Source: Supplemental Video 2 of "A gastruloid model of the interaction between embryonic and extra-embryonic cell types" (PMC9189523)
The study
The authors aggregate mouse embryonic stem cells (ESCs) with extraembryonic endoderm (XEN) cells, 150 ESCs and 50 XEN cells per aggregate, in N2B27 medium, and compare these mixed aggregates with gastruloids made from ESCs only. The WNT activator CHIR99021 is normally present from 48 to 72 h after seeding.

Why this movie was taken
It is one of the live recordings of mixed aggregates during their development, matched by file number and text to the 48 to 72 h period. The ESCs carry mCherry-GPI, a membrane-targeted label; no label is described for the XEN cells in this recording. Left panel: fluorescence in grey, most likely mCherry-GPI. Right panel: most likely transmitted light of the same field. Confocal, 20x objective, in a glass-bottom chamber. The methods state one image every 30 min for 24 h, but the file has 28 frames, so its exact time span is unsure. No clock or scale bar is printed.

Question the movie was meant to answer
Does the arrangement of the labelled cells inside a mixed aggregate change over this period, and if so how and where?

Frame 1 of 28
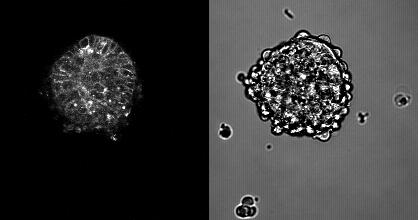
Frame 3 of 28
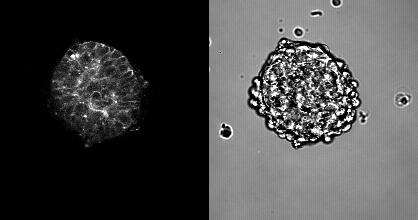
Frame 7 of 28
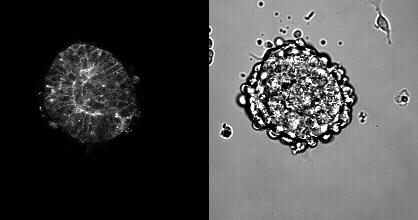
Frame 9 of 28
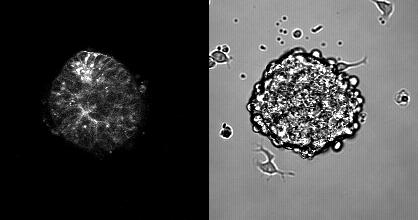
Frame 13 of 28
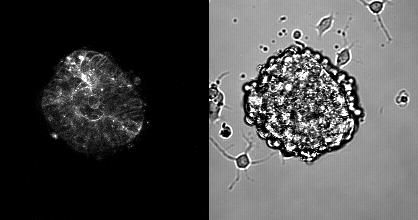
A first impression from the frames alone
Inner contour remodels from loop to arc, star and ring while surface landmarks stay almost still. Seen: a knob on the lower margin (about frames 2-11) and a faint labelled body on one flank (about frames 4-13) keep nearly the same place. Over the same frames the inner mCherry-GPI-rich line passes from a small contour to a loop, a long arc, a star and a near-closed ring. Inference: a large roll would have moved these landmarks, so this stretch is better evidence for real remodelling of probable apical surfaces than the later frames. ESC rosette foci may open, fuse and re-pinch within hours instead of maturing one way into a lumen. Caveat: fixed landmarks do not exclude a small focus change or tilt.

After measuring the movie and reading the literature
Inner cell outline changes; reversal not shown
In one mixed stem-cell aggregate a bright inner line changes shape over about twelve frames, which fits the opening and merging of cavities the authors report, but a single optical slice cannot show whether any cavity closed again.

What would decide this, depth stacks and an apical marker, was not recorded. All statements below come from one aggregate.

In the embryo, epiblast cells beside extraembryonic endoderm gather into rosettes whose apical tips open into a cavity. Mixed ESC/XEN aggregates do something similar. The question is whether this movie also shows cavities closing again.

The shapes the first reader saw are present. A bright membrane line passes from a hook (frame 3) through a loop (4-6), an arc (7) and a star (8-10) to a near-closed ring (13), with columnar cells radiating from it. An apical surface is the likely reading, but ZO-1 and aPKC are shown only at 96 h in fixed sections.

The still-landmark argument is half valid: 1 of 2 landmarks holds in fluorescence. The flank body keeps angle, radius and brightness in 10 of 10 frames (4-13). The lower knob is still seen in transmitted light, but its mCherry falls from 18.7 to 1.3 between frames 2 and 4. The two channels need not sample the same depth, so it no longer marks the confocal slice. Local death could also dim it.

Interior similarity is lower in 6 of 6 steps of frames 2-8 than in 5 of 5 steps of 8-13. Arc-to-star, the only apparent reversal, is one step (7-8), with the lowest similarity of the stretch and a sudden upper-left brightening. That makes it the least secure transition. But several measurements speak against a large slice jump there: the section edge moves by at most 2 px, the rim changes no more than usual, and the surface annulus shows no such split. Similarly low sector values occur at other steps, and the measure scored 0.59 on the visible turn at frames 1-2, so it cannot separate turning from remodelling. A small tilt or z shift stays possible; a large one is unlikely. At frame 14 brightness and content jump, closing the usable stretch.

Video 1, another aggregate, shows ring-like then star-like sections; this is partial agreement in 1 of 1 comparable movie. The two Sox1-GFP movies opened cannot test it.

The authors already report, from this movie, that lumina open and merge between 48 and 72 h. The nearest outside paper, PMC12238380, followed rosette, lumen and fusion in a mouse-ESC epiblast model in 3D. Supplemental Figure 1d was not available.

Verdict: shape change seen; opening and merging known; reversal rests on one step in one aggregate and is undemonstrated, about 7% likely. A star and a ring at different depths of one cavity would end the claim.

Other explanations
1) Mostly re-slicing of a nearly unchanged cavity by tilt or z shift, about 20%. For: knob fading, sudden upper-left brightening at 7->8, one plane, unembedded aggregate. Against: steady section edge and rim, no annulus drop, flank body held, no roll pattern by sector. A tilt about an axis through the flank body, or a small z shift near the equator where the edge hardly changes, is not excluded.
2) True reversible opening, fusion and re-pinching (first reader), about 7%. Support is 1 apparent reversal (7->8) in 1 aggregate; it needs depth data that do not exist.
3) Line is debris or unpolarised contacts, about 3%. Against: continuous line with radial columnar cells; ZO-1/aPKC line lumina in this system, but at 96 h and in fixed sections.
Knob fading by local cell death or shedding of label is also possible; overall label did not fade.

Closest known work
PMC9189523 (source; passages and Figs 1, 3, 6 opened): same movie, same event, lumen opening and merging. Left as new: only the possible reversal, which is not shown.
PMC12238380 (opened, passages; nearest outside paper): mouse-ESC epiblast model; rosette of about 10 cells opens a lumen, lumen number rises then falls by fusion through cell motion at low pressure. Same rosette-lumen-fusion logic with 3D counts; no XEN cells; ends at one lumen.
PMC9534490 (opened, passages): epiblast/primitive-endoderm aggregates in N2B27 form rosette then cavity; same cell pairing, not these contour dynamics.
PMC3991392 (abstract only): epiblast rosette, apical constriction, lumen.
PMC11620743 (abstract only): single lumen in mouse and human secondary neurulation, several coalescing in chick.

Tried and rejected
Circle fitting picked small cell-like circles. Sector correlation for a roll axis gave no clear pattern, so low sector values are not used as proof of a slice jump. Rim and edge test for a slice jump at 7->8 came out negative. Inner correlation cannot tell rotation from remodelling: the visible turn at 1->2 scored 0.59. First landmark search caught debris and was replaced by templates. Knob matches in frames 8-9 may be wrong. Right debris template was poor after frame 6 (0.45-0.52 up to frame 13), partly because of shape change, so stage stability rests on the left debris. Literature searches cover titles and abstracts only.

